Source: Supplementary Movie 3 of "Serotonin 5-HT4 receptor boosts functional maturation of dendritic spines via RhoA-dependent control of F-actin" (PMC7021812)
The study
The authors activate the serotonin receptor 5-HT4R in neuroblastoma cells and mouse hippocampal neurons and examine RhoA signalling, the actin cytoskeleton, dendritic spine shape and synaptic transmission.

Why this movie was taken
It follows individual dendritic spines of cultured hippocampal neurons (about 12 days in vitro) during treatment with BIMU8, a 5-HT4R agonist (10 µM, added to the bath). Left: RhoA activity from the FRET biosensor Raichu-RhoA, as the YPet/mTurquoise ratio (higher means more active RhoA; colour bar 0.7 blue to 1.1 red). Right: LifeAct-mRuby fluorescence in the same spines, reporting F-actin (colour bar 0.1 blue to 0.5 red). The white line appears to be the spine and dendrite contour. Confocal images every 2.5 min: 7.5 min of baseline (-7.5 to 0 min), then 10 min with BIMU8; on-screen text marks stimulation and time. No scale bar is visible in the frames supplied.

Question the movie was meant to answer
Do RhoA activity, F-actin signal and spine shape change after BIMU8 is added, and if so where and when?

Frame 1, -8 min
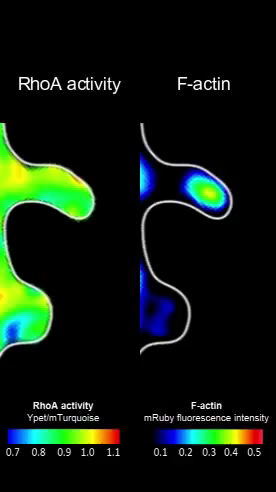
These two dendritic spines are excitatory postsynaptic compartments on a hippocampal dendrite, whose shaft runs along the cut edge. Spines have no microtubule scaffold of their own to hold their shape; they rely on actin filaments, most of which turn over in under a minute while a smaller stable pool lasts about 17 min (PMC4122166), so shape reflects the balance of assembly, severing and myosin contraction. RhoA is one regulator of that balance: in its GTP-bound form it acts through ROCK, LIMK and cofilin to stabilise filaments, through myosin II to contract them, and through formins to build them. In other work, 5-HT4R couples to Gs, raising cAMP, and to G13, which can activate RhoA through RhoGEFs. BIMU8 will test whether that second route operates inside single spines.

At baseline, before agonist, RhoA is already moderately active in both spines (ratio mostly 0.85–1.0), somewhat higher where the longer spine joins the dendrite and along one flank of its head, and lowest (about 0.7) in a pocket of the stubby spine. F-actin is distributed quite differently: it peaks near 0.4 in the longer spine's head, is scarce in its neck, and barely registers in the stubby spine. The longer spine therefore probably has the more mature actin core, although LifeAct intensity also depends on spine thickness. Resting RhoA activity alone does not predict where filaments accumulate.

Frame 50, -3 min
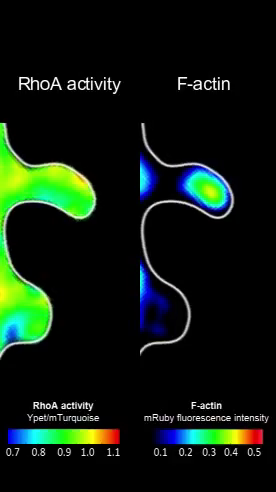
Without agonist, the longer spine is already remodelling: it begins to round its head outward along the upper flank, enlarging the outline by about 5% over the last 5 min, almost all of it in the second half of that interval. Its actin core keeps the same peak near 0.40 but spreads, with the area above 0.2 growing by about a quarter. New filaments at the margin of the core could be pushing the membrane out, although a head lying slightly differently in the focal plane could look similar. The fast actin pool known from other spines renews itself several times in this period, so growth of this kind needs no stimulus.

RhoA activity keeps its broad pattern, including the high rim on the longer spine's upper flank and the low pocket in the stubby spine. In other spines active RhoA spreads by diffusion into the shaft (PMC6123351), so persistence suggests that GEFs and GAPs keep working locally, although uneven sensor signal in so small a volume could contribute. The pattern is not entirely fixed: activity edges up at the longer spine's tip and in the middle of the stubby spine's head (each by about 0.03), and slips slightly at the upper neck.

The stubby spine holds its outline while its faint F-actin thins and the adjacent shaft brightens slightly. These drifts set the baseline that any response to BIMU8 must exceed.

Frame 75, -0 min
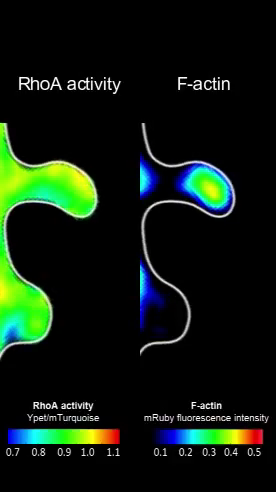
The longer spine is growing its head before any agonist is present: in this last baseline step the outline enlarges by about a further 8%, again along the upper flank, so the head is now some 14% larger than at the start while the shaft beside it has not moved. The actin core grows with it, its area above 0.2 now about half as large again as at the start, and its centre shifts toward the bulging flank. The peak stays near 0.4, so the spine is widening its core rather than packing it more densely, as expected if filament assembly at its margin drives the bulge.

RhoA activity does not rise at its highest point, which stays just above 1.0, but its distribution softens: the thin rim on the flank gives way to a broader zone near 1.0. Activity continues to climb at the tip (to about 0.95) and in the middle of the stubby spine's head (to about 0.92), the stubby spine's low pocket becomes shallower, and the upper neck of the longer spine slips below its starting level. The loss of the sharp rim weakens the case for a fixed RhoA activation site there.

The stubby spine keeps its outline and loses most of its remaining faint F-actin. Because the two spines diverge, bleaching alone is unlikely to explain both; independent actin remodelling is more probable. Head growth or a tip RhoA rise at this same pace after BIMU8 could not be credited to the agonist; a rise in peak F-actin or peak RhoA activity would be new.

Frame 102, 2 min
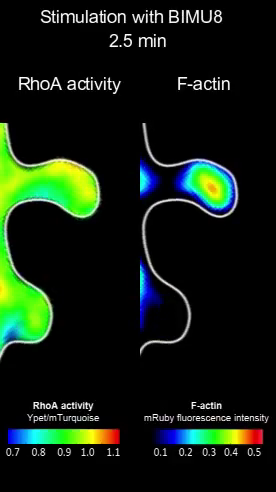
In the first 2.5 min with BIMU8, the longer spine continues the head growth that began before agonist, and for the first time also concentrates its actin. The outline enlarges by about 9%, barely faster than in the last baseline step, again at the upper flank and tip. The F-actin peak, constant near 0.40–0.41 through the baseline, rises to about 0.44, so this is the first reading to leave its baseline range. Denser filament assembly or slower severing could produce it; a thicker head would also hold more LifeAct, and the core was already widening, so attribution to 5-HT4R remains tentative.

RhoA activity has not clearly responded. Its peak on the upper flank is about 1.02, no higher than a small step above its baseline values, although the zone near 1.0 is wider and its highest point now lies closer to the neck than the baseline rim did. The tip and the middle of the stubby spine's head keep rising, but no faster than before agonist. An early G13–RhoA signal is therefore possible but not visible as a change of pace, and the actin gain comes before any distinct RhoA gain.

The stubby spine shows no clear response: its outline holds, its low-RhoA pocket persists and goes on becoming shallower, and its faint F-actin keeps fading as before.

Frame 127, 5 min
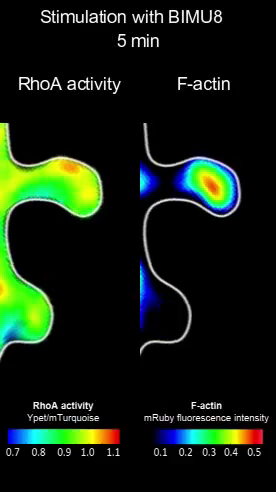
The longer spine is now raising peak RhoA activity and peak F-actin together in its head, the first combined change to exceed its baseline drift. On the upper flank RhoA activity gathers into a distinct patch near 1.05, after holding between 1.00 and 1.02 through the baseline and the first agonist image. The patch sits on the same flank as the baseline rim but closer to the neck, in the part of the head that has bulged out since the first image. Local RhoGEF recruitment, possibly through 5-HT4R–G13, would fit. Because the biosensor is a ratio, a thicker head alone should not raise it. The upper neck, which had been slipping, turns slightly upward, while the underside of the neck stays low. The tip rises too, but it was already rising before agonist.

The actin core climbs to about 0.47 and enlarges, but stays central, about a third of a head width from the RhoA patch. RhoA probably acts here through diffusible steps, such as ROCK–LIMK inhibition of cofilin, although cAMP signalling or head thickening could contribute. The head enlarges by a further 7–8% at the flank and tip, close to its pace before agonist.

The stubby spine gains no F-actin or clear growth. Its head spot of RhoA activity strengthens along its baseline trend, and a focus where it joins the shaft, steady until now, rises slightly. The actin response therefore differs between neighbours.

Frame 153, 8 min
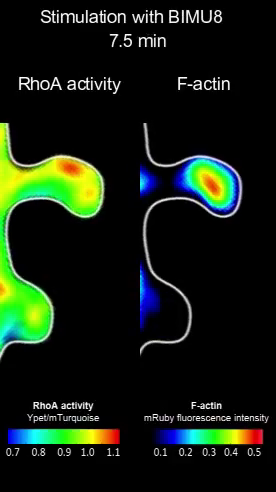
The longer spine keeps activating RhoA while its actin core levels off, so the two responses are separating in time. RhoA activity in the upper-flank patch rises from about 1.05 to nearly 1.1 and spreads deeper into the head, and activity at the upper neck climbs back to its first baseline level, while the underside stays low. Activation still outpacing inactivation at a preferred site fits sustained 5-HT4R–G13 signalling, although receptor and GEF were not imaged. A weaker focus just above 1.0 stands out near the tip, where activity has been rising since before agonist.

F-actin stays near 0.47–0.48 with little further spread. Assembly and loss may have reached a new balance, or added RhoA output may go into myosin tension, though bleaching could hide a small gain: F-actin signal in the shaft beside the spine is now slightly below its level at agonist addition. The head still swells at the tip and upper flank while the shaft stays put, so this is not dendrite drift, but it gains only about 4%, half the earlier pace, in step with the slowing actin core.

The stubby spine keeps its outline almost unchanged but raises RhoA activity at two foci: the one where it joins the shaft passes its baseline level, which suggests a response, and the one in its head reaches about 1.0, slowing along its earlier trend. Its faint F-actin reaches only slightly farther into its base, within its baseline variability.

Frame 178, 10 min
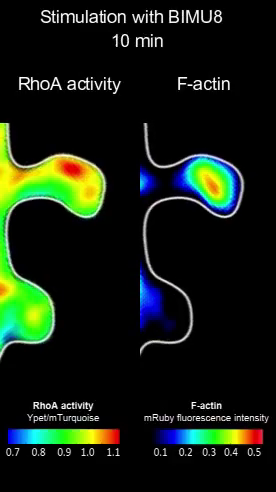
By 10 min of BIMU8, the longer spine is still raising RhoA activity while its actin core no longer grows, so the separation seen at 7.5 min widens. The upper-flank patch slightly exceeds 1.1, the region above 1.05 about doubles, and the upper neck reaches about 1.05, now above its baseline level. The tip focus strengthens more slowly. This continued build-up favours ongoing GEF activation, probably through 5-HT4R–G13, over a brief pulse.

The F-actin peak eases from about 0.48 to 0.46, and the total signal in the head is level. Assembly may have reached balance with turnover, or RhoA–ROCK may be adding myosin tension instead of filaments. Bleaching is also possible, since the shaft beside the spine has lost about 15% of its peak F-actin signal since agonist was added. The head enlarges by another 4–5% at its flank and tip while the shaft stays put; it is now about a quarter larger than at agonist addition. The head shows no contraction, but the neck has thinned slightly over the same period, so the spine looks more mushroom-like.

The stubby spine raises RhoA activity further where it joins the shaft, from about 1.04 to 1.06, while its head focus holds near 1.0. Its faint F-actin extends farther from its base toward the head, and its edge moves out slightly. This partly reverses its baseline loss of F-actin, so a weak, late response is possible. Without a vehicle control on this dendrite, these two spines alone cannot establish receptor dependence.

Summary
Dendritic spines keep their shape through rapid actin turnover, which RhoA tunes through filament stabilisation, formin-driven assembly and myosin tension. The longer spine was already growing before agonist: from -7.5 to 0 min its head outline enlarged by about 14%, bulging at the upper flank, and its actin core became about half as large again, though its peak stayed near 0.40. RhoA activity stayed mostly at 0.85–1.0, with a steady peak near 1.0 on that flank, but was rising at the tip and in the stubby spine's head. The stubby spine lost faint F-actin.

After BIMU8, the longer spine's actin peak rose to about 0.44 at 2.5 min and 0.47–0.48 at 5–7.5 min, then eased to 0.46. Peak RhoA activity first rose clearly at 5 min and kept climbing, from about 1.0 to 1.1 at the upper flank, with a later gain at the upper neck. The head gained about another 27% by 10 min, at a pace close to baseline until 5 min and slower afterwards. The stubby spine changed little in shape. In other work 5-HT4R acts through Gα13 and RhoA in hippocampal neurons (reported in PMC12386363), a plausible route, but this movie does not image that step.

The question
The movie answers partly. Two features of the longer spine break from their baseline course after BIMU8: peak F-actin, by 2.5 min, and peak RhoA activity at the upper flank, by 5 min and highest at 10 min. The upper neck and the junction of the stubby spine with the shaft also turn upward in RhoA activity from about 5 min, after a falling or flat baseline. Head enlargement, widening of the actin core, and the RhoA rise at the tip and in the stubby head all began before agonist and did not clearly accelerate, so they cannot be credited to it here. The stubby spine shows only a slight late outward movement of its edge and a partial return of faint F-actin.

Companion reconstructions of other dendrites help: one vehicle-treated spine stays thin with a similar RhoA map at 15 min, while one BIMU8-treated spine gains a broad head and higher RhoA activity. That supports an agonist effect on shape, but with one highlighted spine each and no antagonist it does not establish receptor dependence.

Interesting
First, the longer spine activates RhoA in the part of the flank that has newly bulged out, while its actin core stays central. A RhoGEF or receptor cluster could be recruited to expanding membrane, perhaps beside the synapse, or growth could come first and RhoA follow. I am fairly confident of the offset, less of its cause. Imaging 5-HT4R, PSD-95 and a RhoGEF, with a RhoA-insensitive sensor as control, would test it.

Second, the order is actin first, RhoA second: peak F-actin rises before peak RhoA activity and levels off while RhoA keeps climbing. RhoA may stabilise or tension a core that is already assembling rather than start it. Confidence is moderate, because images come only every 2.5 min and bleaching or thickness could alter the LifeAct signal. Faster imaging, actin photobleaching recovery, a volume marker and ROCK or formin inhibitors would help.

Third, neighbouring spines respond unequally in actin and shape, although both gain RhoA activity. The actin-rich spine may hold more RhoA effectors, or may simply have been growing already. Confidence is low with one spine of each kind. Many spines, sorted by baseline F-actin, baseline growth and receptor content, with longer baselines and vehicle controls, would resolve this.

